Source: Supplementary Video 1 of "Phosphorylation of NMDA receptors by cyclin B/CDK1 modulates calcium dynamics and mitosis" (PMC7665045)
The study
NMDA receptors are glutamate-gated calcium channels. The authors express the NR1 and NR2A subunits, normal or mutated, in human HEK293 cells and test whether the receptor's phosphorylation state matters for calcium entry and cell division.

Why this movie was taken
It is the live-imaging part of the cell-division tests. The cells carry phosphomimetic NMDA receptor mutants, in which a serine in the first intracellular loop is replaced by glutamic acid to imitate constant phosphorylation. H2B-mCherry marks the DNA; the receptor is not shown. The image runs from red to yellow, probably an intensity colour scale, though the paper does not say. Half of the wells had glutamate/glycine for 15 min before imaging; which group this cell came from is not stated. Imaging used a 20x lens, with 20 µm z-stacks (4 µm spacing) every 5 min for up to 24 h. The printed clock runs from 0 to 652 minutes. No scale bar is described. Text and arrows were added by the authors.

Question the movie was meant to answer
How does the DNA of a cell expressing these mutant receptors look and behave over time, including through any division?

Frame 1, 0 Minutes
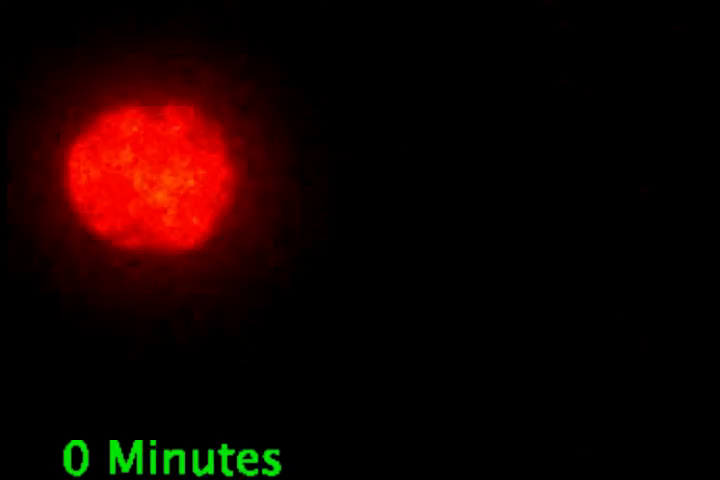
This human HEK293 cell is in interphase, its chromatin decondensed inside a single rounded nucleus. H2B-mCherry is built into nucleosomes, so its signal maps the DNA: it fills the nucleus with a finely mottled texture, has a smooth outer limit and shows no separate chromosomes. Denser patches probably hold more compact chromatin, and the dimmer ones may be nucleoli. The faint surrounding halo is probably out-of-focus light, perhaps with some unincorporated histone, so it does not outline the cell. DNA shape alone cannot separate G1, S and G2.

The cell also carries NMDA receptors, unseen here, which are tetramers built from NR1 and NR2A. Glutamate and glycine together open their pore, and calcium enters once depolarization relieves the magnesium block. In other cells, calcium signals through calmodulin and its kinases and phosphatases help control entry into and progress through mitosis. In this mutant, a glutamic acid in the first intracellular loop adds a fixed negative charge where phosphate would sit, so a kinase or phosphatase can no longer switch that site. The experiment asks whether such a cell can condense, align and separate its chromosomes normally. One cell without a control alongside can show its fate but not establish the cause.

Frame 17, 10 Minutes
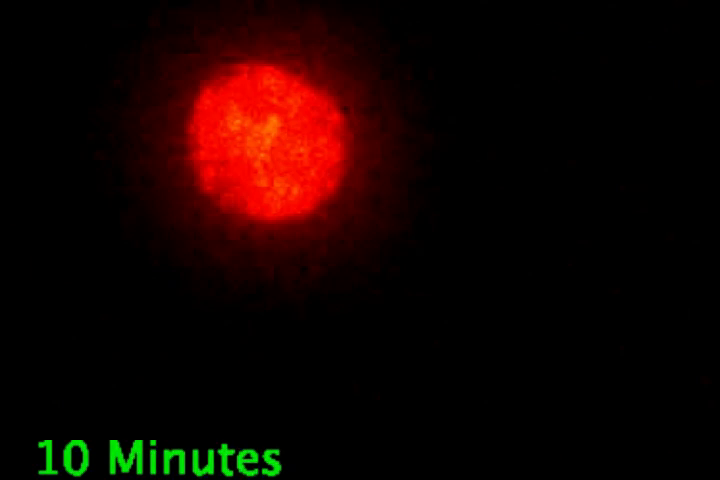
The cell stays in interphase, but its nucleus is carried about three-quarters of its own diameter, mostly after the first few minutes. It travels as one intact body: the H2B-mCherry territory keeps roughly the same area and a continuous limit, becoming only slightly rounder. HEK293 cells attach weakly, so the whole cell may be crawling or shifting on its substrate. Alternatively, the cytoskeleton may be moving the nucleus within a stationary cell, through motors and actin coupled to the nuclear envelope. Neither membrane nor neighbours are visible to separate these, and stage drift is also possible.

The denser chromatin patches change arrangement, and the nucleus's longer axis tilts before its outline rounds, which suggests some rotation or a change in the depth seen. This is probably not chromosome condensation: the patches do not resolve into threads, and the nucleus does not shrink. Movement alone therefore gives no sign that mitosis is near, or that the mutant receptor is responsible.

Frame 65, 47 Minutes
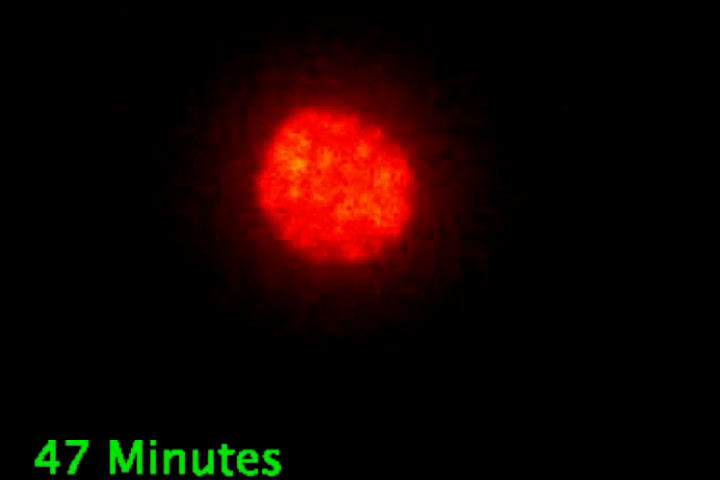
The cell remains in interphase, while its nucleus keeps turning and being gently deformed. It moves on by only about half its diameter in 37 minutes, slower than before, and its path bends partway. That change of direction argues against steady stage drift and favours a wandering cell or a nucleus moved from within, though irregular drift remains possible.

The H2B-mCherry outline alternates between oval and nearly round, its long axis swings, and around 40 minutes one edge is briefly indented. Probably the nucleus is rotating and tilting under uneven cytoskeletal forces; in other cells, dynein pulling along microtubules can rotate nuclei, and actin can dent them.

Dense chromatin patches keep rearranging, and one especially bright patch at 40 minutes does not persist, so it may reflect tilt or focus rather than compaction. With nuclear area nearly unchanged and no threads resolved, the cell shows no sustained mitotic condensation.

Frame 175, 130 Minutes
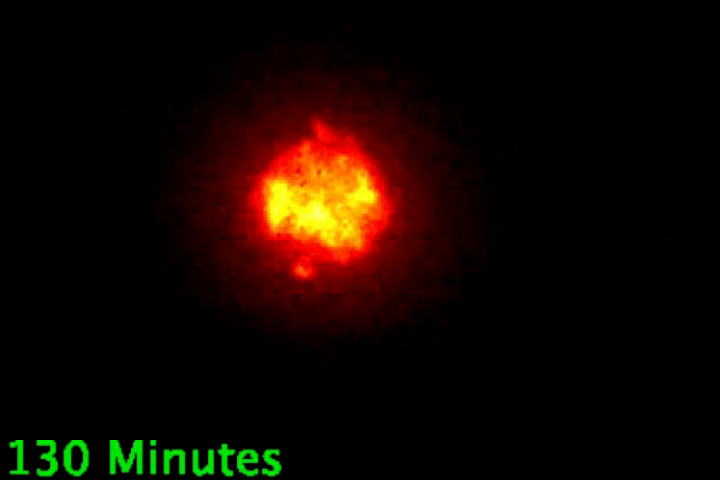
The cell has entered mitosis but is struggling to bring every chromosome to the spindle equator. By 60 minutes its DNA had condensed into separate clumps, so the nucleus at 47 minutes was probably already in late G2 or early prophase. Most chromosomes gathered into a dense plate by 75 minutes, with stragglers on both sides. These dwindled to a few by 115 minutes, lying well off the plate where the spindle poles would be expected.

The plate also swung repeatedly, so the spindle or whole cell is probably rotating. The present rounded H2B-mCherry mass is about as wide as the plate was long, favouring a plate seen nearly face-on over a re-formed nucleus. At least one small body remains outside.

No anaphase is visible about 55 minutes after the plate formed. Unattached kinetochores on the stragglers probably keep the spindle checkpoint active, blocking APC/C-Cdc20 and preserving cohesin. Faulty attachment or weak chromosome transport could explain them; a receptor effect remains unproven.

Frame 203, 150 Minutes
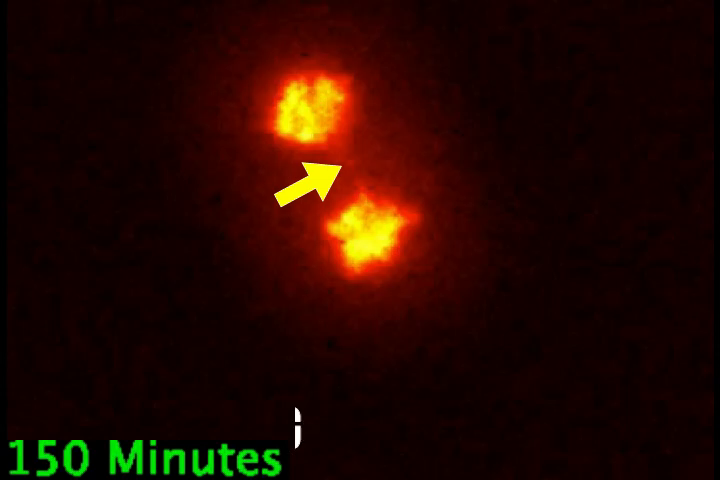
The cell has entered anaphase and pulled its chromosomes into two groups. The rounded mass at 130 minutes was indeed a plate: by 137 minutes it had turned edge-on as a compact bar, still with small H2B-mCherry bodies on both sides. Some remained well off the plate at 140 minutes. By the 142-minute frame two masses had formed, joined by broad chromatin, with a thin arm projecting sideways. They are now clearly apart, compact and similar in size.

Separase has probably cut cohesin after APC/C-Cdc20 activation, letting shortening kinetochore fibres and spindle elongation move the sisters apart. The outlying bodies could be chromosomes whose faulty attachments escaped the checkpoint, or fragments without kinetochores; where they ended up is unclear.

A faint strand of H2B-mCherry, with a slightly brighter bead, crosses the gap at 147 minutes, before the background is brightened, and the tip of the authors' arrow lands on it. Chromatin is therefore probably still strung between the sisters, as a thin bridge or a lagging chromosome, although the signal is only a little above the surrounding glow. Cytokinesis cannot be judged without a membrane marker.

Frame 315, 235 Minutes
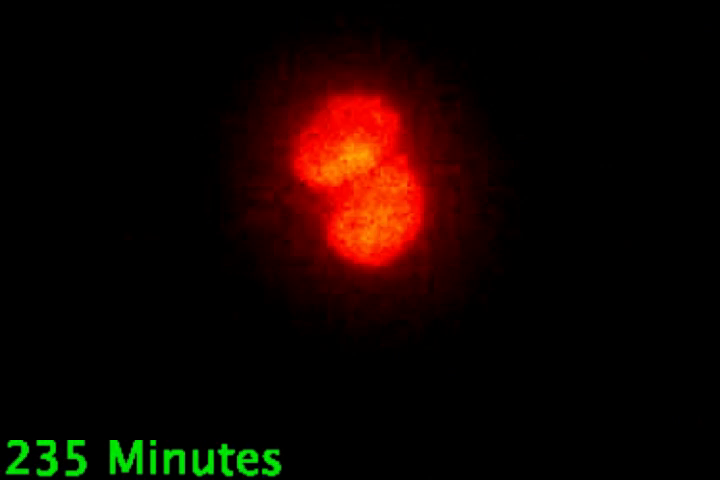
The cell has left mitosis and is rebuilding two interphase-like nuclei. The authors label the arrowed gap "chromosome lagging"; the faint beaded strand there could equally be a bridge or a laggard drawn out between the poles. One anaphase image is held from 150 to 197 minutes while the clock runs. When motion resumes the masses have hardly changed, so the hold probably adds about 45 minutes that the cell did not spend in anaphase.

From 197 to 202 minutes one mass still has a tapered point aimed at its partner, as a strand retracting or being reeled in would leave. By 205 minutes that point and the jagged arms have gone, and the masses then enlarge into smooth, bean-shaped nuclei. Falling Cdk1 activity probably lets phosphatases reverse condensation as envelopes re-form and import proteins. The dimmer H2B-mCherry fits chromatin spreading.

The sister nuclei also come back together and now touch or overlap, with a notch between them. Daughter cells often respread this way after cytokinesis, but failed cytokinesis leaving one binucleate cell would look similar. No separate micronucleus is visible, so lagging chromatin may have joined a nucleus or be hidden.

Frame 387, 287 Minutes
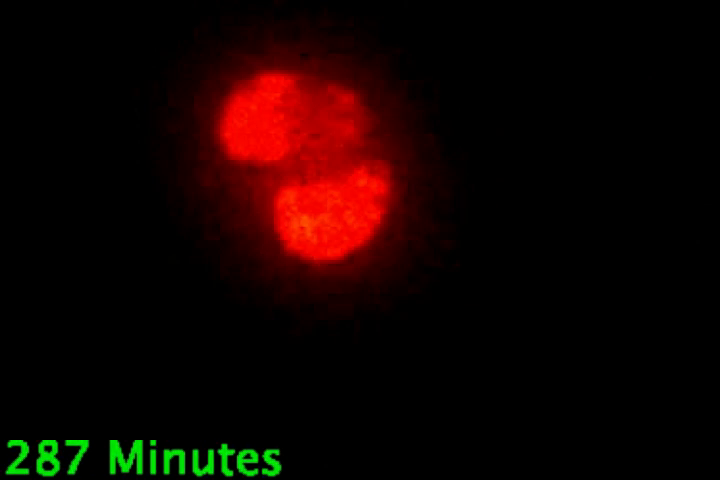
The two daughter nuclei are drawing apart in early interphase, but one is becoming misshapen. It appears lobed by 252 minutes, stretches by 262, then broadens into a dimmer, patchy body. By 287 its H2B-mCherry forms a bright rounded lobe beside a fainter one. The sister nucleus stays compact longer, then develops a blunt projection facing its partner, so the smooth contours of my last note did not persist.

Chromosomes that lag can be enclosed apart from the main mass, leaving lobes or micronuclei in other cells. That may explain this shape, but the contrast between lobes appears within about seven minutes, too fast for much DNA to have moved between them. Tilt or a lobe leaving focus is likelier, and a separate small nucleus remains possible.

The misshapen nucleus dims while the total signal of the pair stays level, which fits chromatin spreading or moving in depth rather than bleaching. The clearer gap, still hazy, favours two cells respreading but does not exclude one binucleate cell.

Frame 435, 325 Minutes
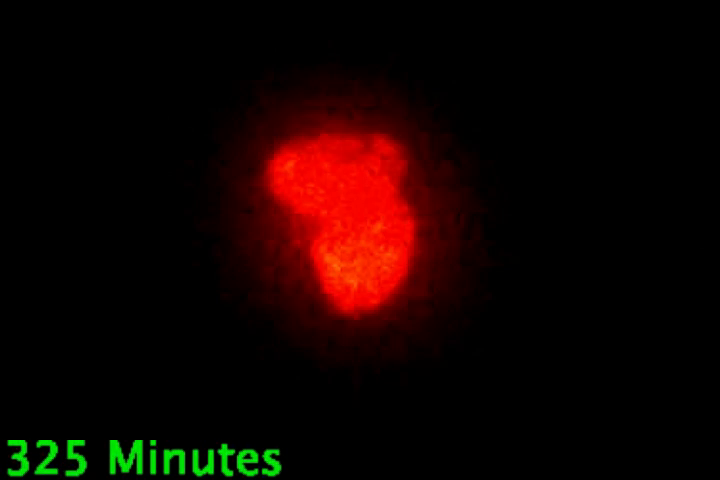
The two daughter nuclei have come back into contact, so the separation I described at 287 minutes was temporary. They touch by 300 minutes and their H2B-mCherry outlines merge by 325, while the pair shifts and pivots together. I therefore withdraw my lean toward two cells respreading: a binucleate cell, whose nuclei share one cytoskeleton, now fits equally well, as do two daughters pressed together. True nuclear fusion is unlikely, since intact envelopes normally keep interphase nuclei separate; overlap in depth would look the same.

The misshapen nucleus loses its fainter lobe and looks rounded at 300 minutes, but a dim, patchy protrusion with a small brighter body appears on its outer side by 317. At 325 a partial cleft still marks off a small knob. This return favours a persistent lobe or adjoining micronucleus tilting through focus, perhaps enclosing chromatin that lagged in anaphase, though new deformation is possible. The sister's projection smooths out by 312 and its outline then lengthens, so that shape was probably flexible. Neither nucleus shows renewed condensation.

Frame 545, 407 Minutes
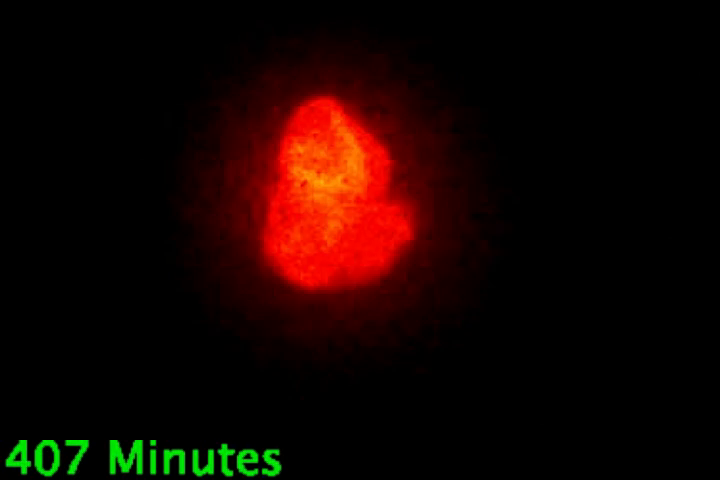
The two daughter nuclei stay pressed together in interphase and turn as a unit, while the small chromatin lobe beside them slips out of sight and another emerges. The first lobe is dim and partly set off by a cleft at 352 and 365 minutes, and it keeps its place until about 390. Such persistence weakens my suggestion of new deformation and favours a lasting lobe or adjoining micronucleus. It may hold the chromatin that lagged in anaphase, though I cannot trace it back that far. From 387 to 392 minutes a faint speck also lies clear of the pair, the first hint of chromatin outside the nuclei, and then disappears, perhaps behind them or out of focus.

The blunt bulge at 407 minutes is probably a different lobe. It emerges from 392 on the far side of the notch, while a corner of the first is still present at 395. The long axis of the pair meanwhile turns by 30 to 40 degrees in the opposite sense to that apparent move. Shared cytoplasm would explain turning together and the long contact, slightly favouring a binucleate cell, but two adhering daughters could also turn together.

H2B-mCherry brightens mainly where the nuclei meet, as overlap in depth would produce, although the total signal also rises by about a fifth. No threads appear, so renewed condensation is unlikely.

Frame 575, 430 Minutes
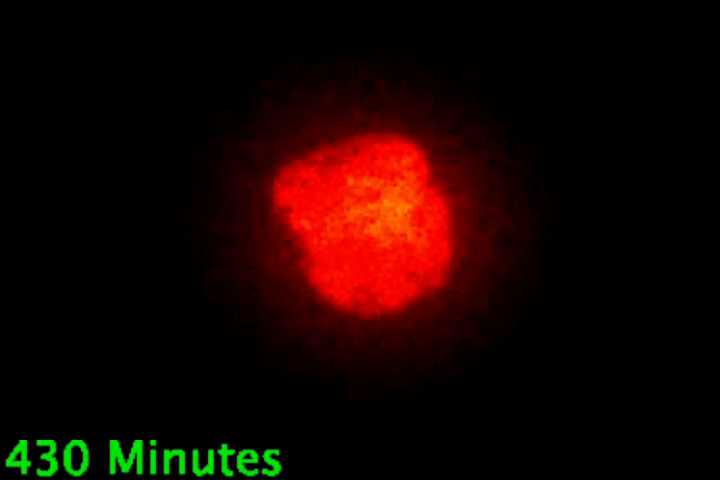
The paired daughter nuclei remain in interphase and repack against each other, so that two nuclei can hardly be told apart by 415 minutes. Their H2B-mCherry evens out into one compact, oval territory, and the bright zone of contact fades, then returns by 425. Fusion would not readily reverse this way, so the nuclei probably rolled over one another and changed their overlap in depth, pushed by microtubule motors and actin.

A small knob emerges on the opposite side of the pair from the 407-minute bulge, stands out behind a notch at 425, then blunts by 430. At 415 minutes a rounded corner is already present there while a point remains on the old side, so the knob is yet another projection: the nuclei either carry several lobes or are flexible enough to push them out and withdraw them. A micronucleus holding lagged chromatin remains possible.

About four hours after anaphase by the clock, once the held image is left out, no threads form; the chromatin is probably in G1.

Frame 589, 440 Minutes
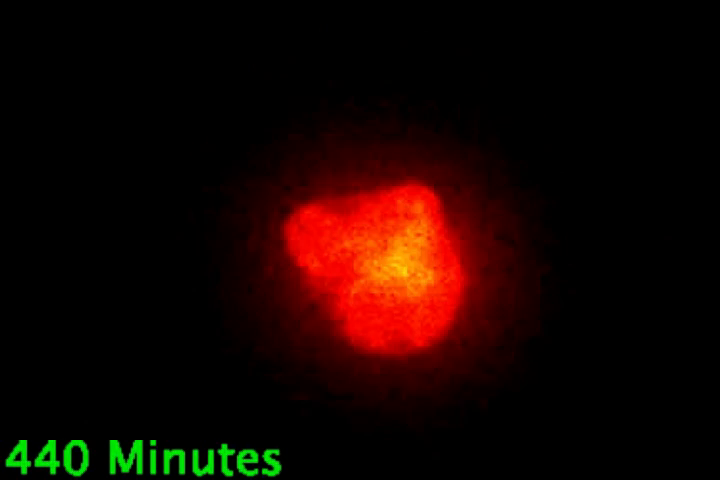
The two daughter nuclei remain in interphase and are sliding further over each other, so their ends now stick out as separate lobes. The H2B-mCherry signal where they meet brightens steadily from 435 minutes, while the rest of the chromatin changes little. That is what two stacked layers of chromatin would give. Renewed condensation is unlikely because the bright zone is diffuse, without threads, and apoptotic collapse would probably compact the DNA more broadly.

One blunt corner becomes a rounded lobe, first set off by a dim patch at 435 to 437 minutes and then by concavities on both sides, while the notch across the pair smooths out. The lobe is about as bright as the unstacked chromatin, so it may simply be the end of an elongated nucleus emerging from under its partner. This weakens my micronucleus reading without excluding it.

The whole group also shifts by roughly a quarter of its width, mostly after 437 minutes, by cell movement, cytoskeletal pulling or stage drift.

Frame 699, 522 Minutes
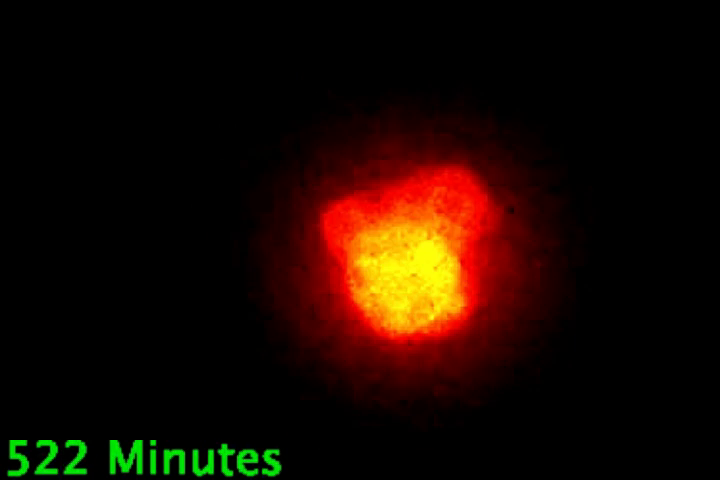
The daughter nuclei remain packed together, and the cell now carries more H2B-mCherry signal than before. The bright zone, a small patch until 452 minutes, spreads from 467 and by 522 fills most of the pair, leaving dimmer lobes at one end. The combined outline stays about the same size, while the total signal climbs smoothly by nearly a third from 440 minutes. Overlap in depth, which I invoked at 440 minutes, redistributes light but cannot add it. Full mitotic condensation earlier raised the total by only about 15%, so compaction is not enough either. The cell is probably still making H2B-mCherry and loading it onto its chromatin, perhaps with DNA replication; stronger illumination or display gain cannot be excluded.

Overlap may still explain why the gain is concentrated in one part of the pair. No threads or separate fragments appear, which argues against condensation and early apoptosis.

The lobe seen at 440 minutes persists to 467, then blunts as the group becomes multilobed. At 495 a small rounded body with a brighter centre is partly set off on the other side; it blends in by 510, and a rounded lobe stands nearby at 522. This revives the possibility of a micronucleus or stable lobe holding lagged chromatin, though its continuity is uncertain.

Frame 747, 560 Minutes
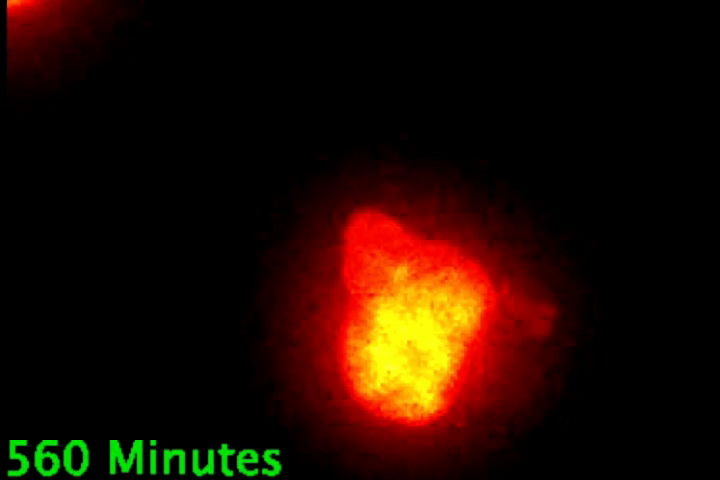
The daughter nuclei remain in interphase, and a small piece of chromatin is now moving away from them. It first shows beside one lobe at 530 to 535 minutes, lies against the nuclear edge as a knob until 547, trails on a tapering stalk at 552, and by 560 is a faint body with only a dim link. This makes a micronucleus, perhaps holding chromatin that lagged in anaphase, likelier than I allowed at 440 minutes. A bleb drawn out from a weak spot in the lamina would look similar; in HeLa cells, nuclear buds can form hours after mitosis and detach as micronuclei [PMC2851613]. A faint speck also lay apart at 387 to 392 minutes, but its link to this one cannot be traced.

The dimmer lobe on the opposite side lengthens and becomes better defined, as one end of a nucleus sliding free would. The bright H2B-mCherry zone stays broad, and the total signal climbs by nearly another fifth, again more than overlap alone can give. One fragment without general collapse argues against apoptosis, though not conclusively.

Another cell's nucleus enters at the field's edge from about 540 minutes. The group shifts the same way, so stage drift may contribute to its movement.

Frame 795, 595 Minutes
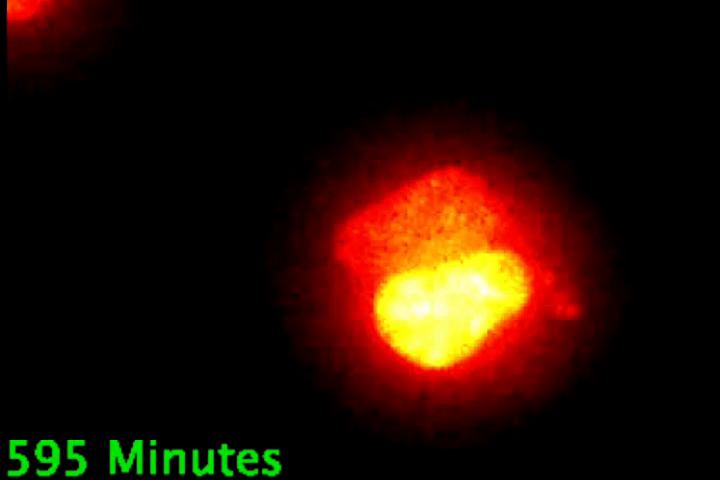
The daughter nuclei have become sharply unequal: one is now compact, intensely H2B-mCherry-bright and cleanly bordered, while its partner spreads beside it, dimmer and angular. Until 582 minutes the pair mainly changed shape, one lobe lengthening as its neighbour blunted. Most of the contrast then arises between 590 and 595.

Two processes probably combine. The total signal has kept climbing, by almost a third since 560 minutes, which fits continued accumulation of H2B-mCherry, though changed illumination or gain remains possible. The last sharp step adds only about 5% to that total, so there light is mainly being redistributed, as when a nucleus tilts upright, slides clear of its partner or comes into focus. The crisp border makes the bright territory look like one nucleus rather than a patch of overlap. It covers about the same area before and after the step, and no threads are resolved, so early apoptosis or premature condensation is unlikely.

The small body persists but does not simply move away, as I suggested at 560 minutes. It fades by 570, looks ring-like and separate at 582, nears the nucleus at 590, then appears as faint specks. A micronucleus drifting through focus fits best; fragmentation is possible.

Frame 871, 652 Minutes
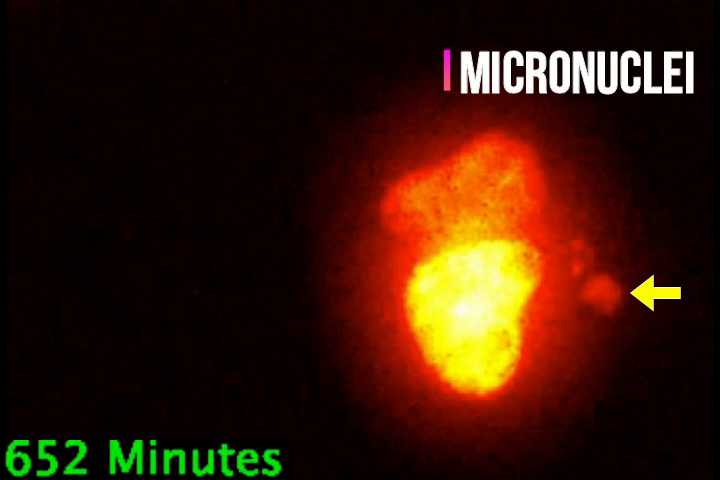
The daughter cell or cells end the movie in interphase, with small pieces of chromatin lying outside the two main nuclei. The specks seen at 595 minutes resolve by 605 into a rounded H2B-mCherry body with a fainter one nearby, and by 615 the larger body stands clear of the nucleus. The authors label this "micronuclei", which fits chromatin wrapped in its own envelope, although no envelope marker shows that. In HeLa cells, micronuclei form from anaphase bridges, from laggards and from chromatids left nearer the poles [PMC2851613]; this cell showed a strand between its sisters and bodies off the plate, but neither can be traced to these pieces. In other cells, such envelopes often rupture, exposing DNA to damage and to the sensor cGAS [PMC8080619].

The bright nucleus lengthens and enlarges without fragmenting, which further weakens early apoptosis or premature condensation, and the total signal goes on rising. Its dimmer partner becomes more lobed, probably a flexible or misassembled envelope.

From about 615 minutes one image is held while the clock runs, so it says nothing about later stability. This one cell shows faulty segregation but cannot tie it to the mutant receptor.

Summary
A dividing cell must compact its DNA, attach every chromosome to the spindle, separate the sisters and rebuild nuclei. H2B-mCherry shows the chromatin steps but not the spindle, membrane or receptor.

This HEK293 cell was in interphase at 0–47 minutes, its nucleus intact and mobile. Its chromosomes had condensed by 60 minutes, and most formed a plate by 75. Stragglers stayed off the plate, which rotated, and chromatin bodies still lay outside it at 137–140. The spindle checkpoint probably delayed separation. Anaphase began by 142 minutes. Two similar masses stood apart at 147–150, with a faint beaded strand between them that the authors label lagging.

By 205–235 minutes the chromatin was decondensing into two nuclei. These parted around 287, touched again by 300, then stayed together, turning and becoming lobed. A faint speck lay apart at 387–392. From about 440 minutes the total H2B-mCherry signal more than doubled, and one territory became much brighter. A small body appeared from about 530 and stood clear by 615, labelled "micronuclei". The cell or cells did not visibly divide again.

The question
The movie answers the descriptive question partly. The DNA condenses, aligns slowly and incompletely, separates into two masses and decondenses, then ends as misshapen, unequal nuclei with small chromatin bodies outside them. The clearest evidence is 75–140 minutes for misalignment, 142–150 for anaphase, 325 and 522 for deformed, packed nuclei, and 605–615 for likely micronuclei. The strand at 147 minutes is close to the limit of detection, could be a bridge or a laggard, and cannot be traced to the later bodies. Held images at 150–197 minutes and from 615 let the clock run without new data. Images change about every 3.6 clock minutes although sampling was stated as every 5, so real durations may be longer than the clock shows. With one cell, no control and unknown glutamate/glycine treatment, the movie cannot show that the phosphomimetic receptor, or calcium entering through it, caused these faults.

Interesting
1. The cell entered anaphase over an hour after forming a plate, with chromatin bodies outside it minutes earlier. The checkpoint may have delayed but then missed faulty attachments, or the bodies may lack kinetochores. Late, incomplete alignment is clear; how unusual it is needs control cells, and the cause is unknown. Image kinetochores, Mad1 and tubulin, with and without a checkpoint inhibitor, in mutant and wild-type cells.

2. The daughter nuclei stayed in contact for about five hours, apparently turning together. Cytokinesis may have failed, leaving one binucleate cell, or two daughters may simply have adhered. I am unsure. A membrane marker, or photobleaching a cytoplasmic dye beside one nucleus, would decide.

3. The total signal was steady to about 370 minutes, then rose nearly threefold by 615, unequally between the nuclei. Overlap or compaction cannot add that much. New H2B-mCherry, partly with DNA replication, is likely, unless illumination or gain changed. The nuclei were similar at 150 minutes, so unequal inheritance is doubtful; depth and focus may add to the contrast. Summed three-dimensional fluorescence from the raw z-stacks, a replication marker such as PCNA, then chromosome FISH, would test this.

